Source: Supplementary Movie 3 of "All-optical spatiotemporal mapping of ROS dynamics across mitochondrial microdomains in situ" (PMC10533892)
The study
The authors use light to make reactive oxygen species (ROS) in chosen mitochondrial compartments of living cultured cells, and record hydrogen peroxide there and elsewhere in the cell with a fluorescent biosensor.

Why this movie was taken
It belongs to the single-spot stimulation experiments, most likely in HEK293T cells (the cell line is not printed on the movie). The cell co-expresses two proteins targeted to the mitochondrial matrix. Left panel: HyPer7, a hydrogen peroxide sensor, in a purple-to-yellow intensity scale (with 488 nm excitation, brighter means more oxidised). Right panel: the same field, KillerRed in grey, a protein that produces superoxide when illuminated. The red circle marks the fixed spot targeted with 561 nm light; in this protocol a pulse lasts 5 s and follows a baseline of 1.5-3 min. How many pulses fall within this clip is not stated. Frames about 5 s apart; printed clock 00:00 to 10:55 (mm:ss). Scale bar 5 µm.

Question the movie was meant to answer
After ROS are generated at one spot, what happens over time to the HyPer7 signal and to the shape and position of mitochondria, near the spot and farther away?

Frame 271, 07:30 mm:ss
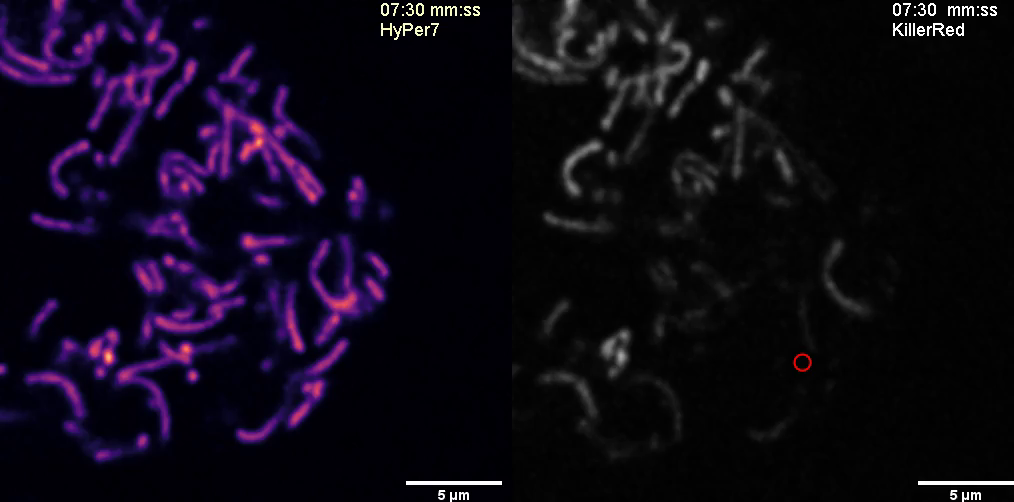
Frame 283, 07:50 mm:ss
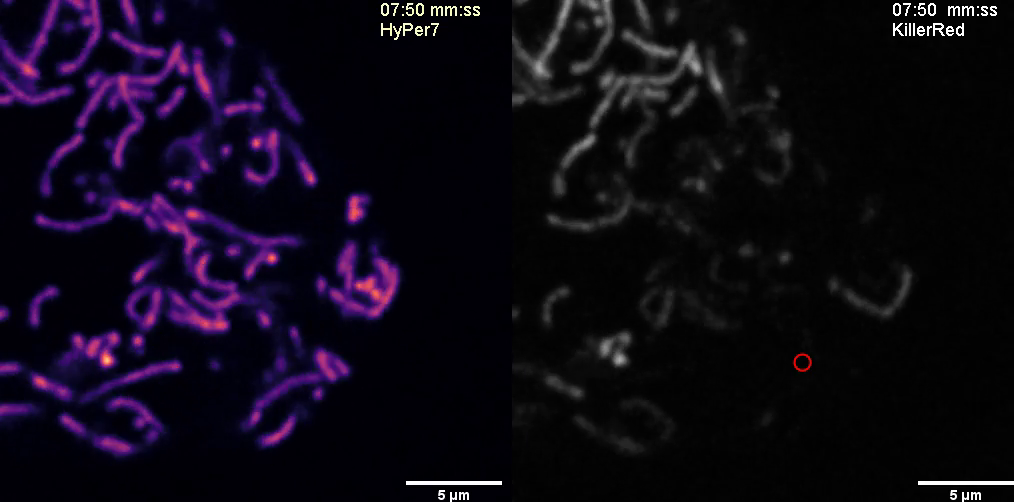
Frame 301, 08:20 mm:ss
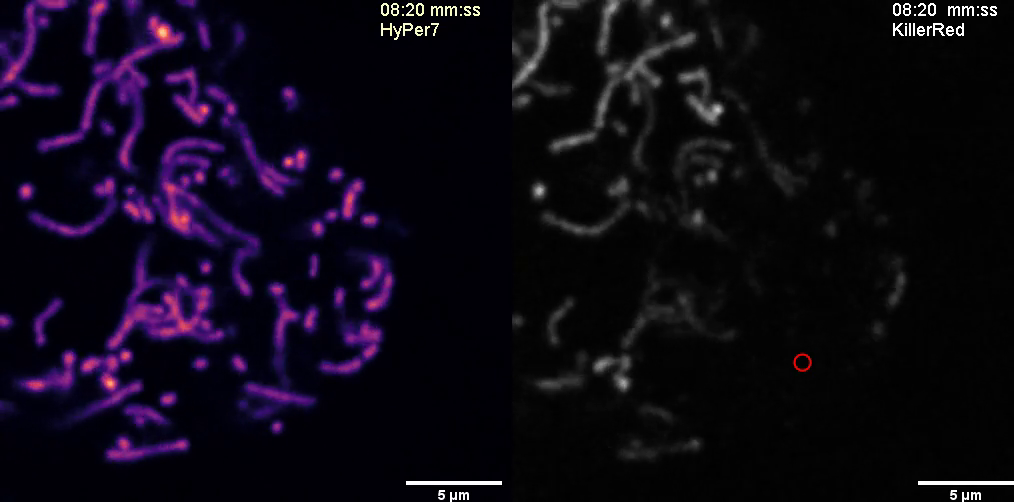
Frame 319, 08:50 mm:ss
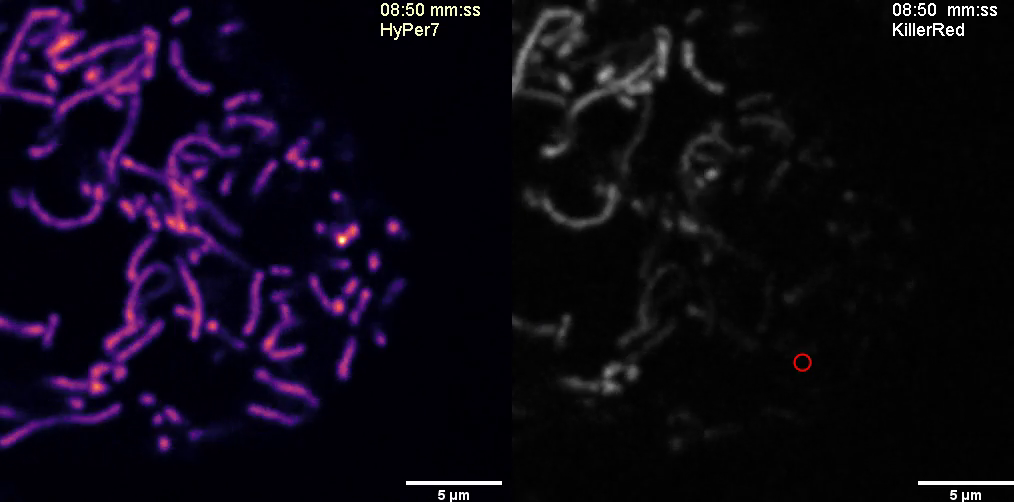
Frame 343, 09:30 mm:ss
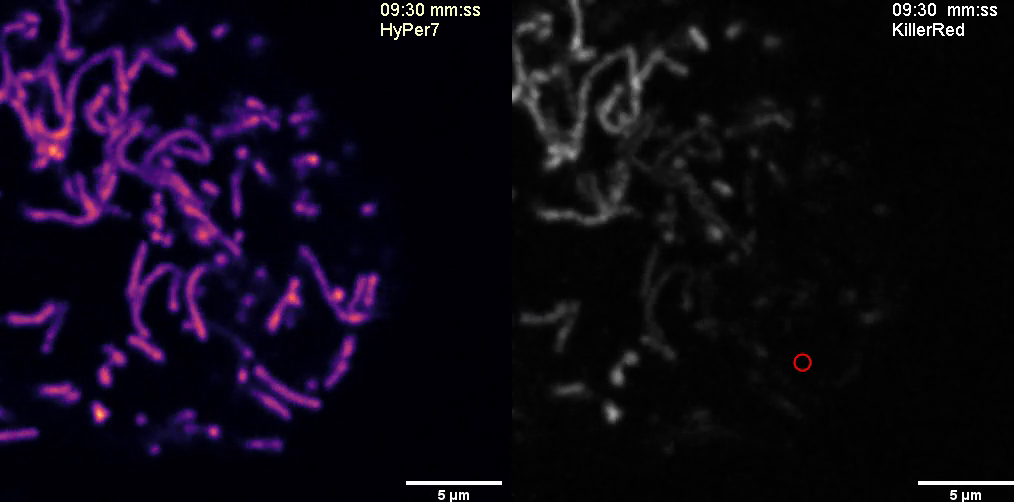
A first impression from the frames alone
One mitochondrion with little KillerRed becomes strongly HyPer7-bright among KillerRed-rich, unresponsive neighbours. Seen: a compact body brightens from 08:10 to 08:15 while its KillerRed stays level. It then travels about 5 µm with its bright head, and its neighbours stay moderate. It has less KillerRed than they do, so simple overlap or high protein load is a poor explanation. Inference: it may be a bleached mitochondrion that moved from the hit region, a spontaneous single-organelle redox burst, or an organelle with weak peroxidase capacity. If it came from the hit zone, low KillerRed would act as a memory of earlier illumination.

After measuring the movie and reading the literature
Bright travelling mitochondrion may be mostly stacked view
In one event, a mitochondrion low in KillerRed appears as a bright dot far from the laser spot and moves about 7 µm; both of its labels brighten together at first and the dot opens into a tubule, so much of the flash could be an upright or folded tubule rather than a burst of peroxide, and the authors already mark the object with an arrow.

What cannot be tested comes first. Orientation needs a z-stack and oxidation needs 405/488 HyPer7; this movie has neither, so the cause below is inferred from one event.

Seen: about 19 µm from the laser target a round, HyPer7-bright body comes into view at clock 08:10, peaks at 08:15 and moves about 7 µm in 45 s. It has much less KillerRed than nearby mitochondria, which change little. The low-KillerRed traveller is real.

Its brightening is weaker evidence of a redox event than it looks. KillerRed rises too: between frames 292 and 298 HyPer7 goes up 2.5-fold and KillerRed 2.0-fold. The 'level KillerRed' of the first reader covers only the last 5 s step. The body then opens into a tubule several micrometres long. Head H/K in 4 of 4 images at 295-304 is 5.2-6.2; the tail, in 5 of 5 measurements, is 4.4-5.8 with ordinary HyPer7 of 70-95. An upright or folded tubule would look like this, and brightenings matched in both labels occur in the one unstimulated movie measured (76 of 15,388 links).

Several measurements go the other way. About 1.3-fold of the first rise is unmatched. The head reads 8.2 in frame 307 and 8.6 in 325, above the tail. Local background raises the head to 6.2-7.0. In the stimulated movie the two channels change together less tightly (correlation 0.41 against 0.86 in the control). A real oxidation component therefore stays open, and I put geometry as main cause at 65%.

Origin is unresolved. Low KillerRed suggests partial bleaching or mixing, but the body enters focus at frame 292. Arrowed mitochondria nearer the hit zone are more depleted (median H/K 15-31), which speaks against an unmixed carry. Later the opened tubule's H/K colour drifts toward that of its neighbours between frames 331 and 352; fusion would do this, but overlap was not excluded and KillerRed conservation was not measured.

The source paper already arrows this body in frames 310-316 and cites the movie for trafficking of oxidised mitochondria in about 1-3% of stimulations; a reviewer noted the lack of numbers. Figs 1 and 5 give population averages. Supplementary Figs 2-4 were not opened. Redox and pH transients in single mitochondria are known. What remains is a caution, for this one object, that single-excitation brightness is not oxidation by itself.

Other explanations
1. Real single-organelle oxidation, with or without rounding. About 15% as main cause, about 35% as a contribution of 1.3-1.9x. For: the unmatched rise and head H/K of 8.2 and 8.6 in 2 images. Against: most of the initial rise is in both channels, and KillerRed of 20-40 grey levels is sensitive to background.
2. Heavily bleached organelle carried unmixed from the hit zone. About 10%. For: low KillerRed; the authors' arrows suggest a path. Against: arrowed objects at 244-259 have H/K about 11-43 at the peak pixel (medians 15-31), and a separate faint streak keeps about 11-28 at 271-295, while the spot appears at 5-6. Arrival with dilution by fusion is not excluded.
3. Matrix pH change. About 5%. Supplementary Fig. 6d shows only a small 488 nm rise with NH4Cl. Not tested in this cell.
4. Weak peroxidase capacity: untested; the movie has no readout of it.
5. Splice, repeated frames or display artefact: unlikely; repeats are regular and neighbours stay steady.

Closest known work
Nearest, opened: PMC10533892 (source). Same object, arrowed, read as trafficking of oxidised mitochondria. Left as new: only the two-channel measurement on this one event.
PMC4802380 (opened): single neuronal mitochondria show redox and pH transients with contraction, using ratiometric sensors; here the sensor is single-excitation and most of the rise is shared with KillerRed.
PMC3981180 (opened): OPA1-dependent pH flashes and photoactivated-GFP matrix diffusion between contiguous mitochondria; relevant to flashes and mixing, no transport of a bleached organelle.
PMC8901740 (abstract only): a second colour corrects motion artefacts in a voltage sensor; same principle, different biology.
PMC7753203 (abstract only): Miro1-dependent mitochondrial positioning and local H2O2; no single-organelle event.

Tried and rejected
Backward tracing: stops at frame 292; no matching body in focus at 286-289. One different organelle per arrow: suggested by a check, not kept as a claim because one continuous tubule changes hue gradually. Tracker rows after 325 jump to KillerRed-rich bodies (KillerRed about 100) and were dropped. Head H/K at 310-322 was set aside for overlap, but the high values at 307 and 325 are kept as evidence against my reading. Not run: KillerRed conservation along the U-shaped tubule, a full-length search of movies 1 and 4, and local background for the tail.

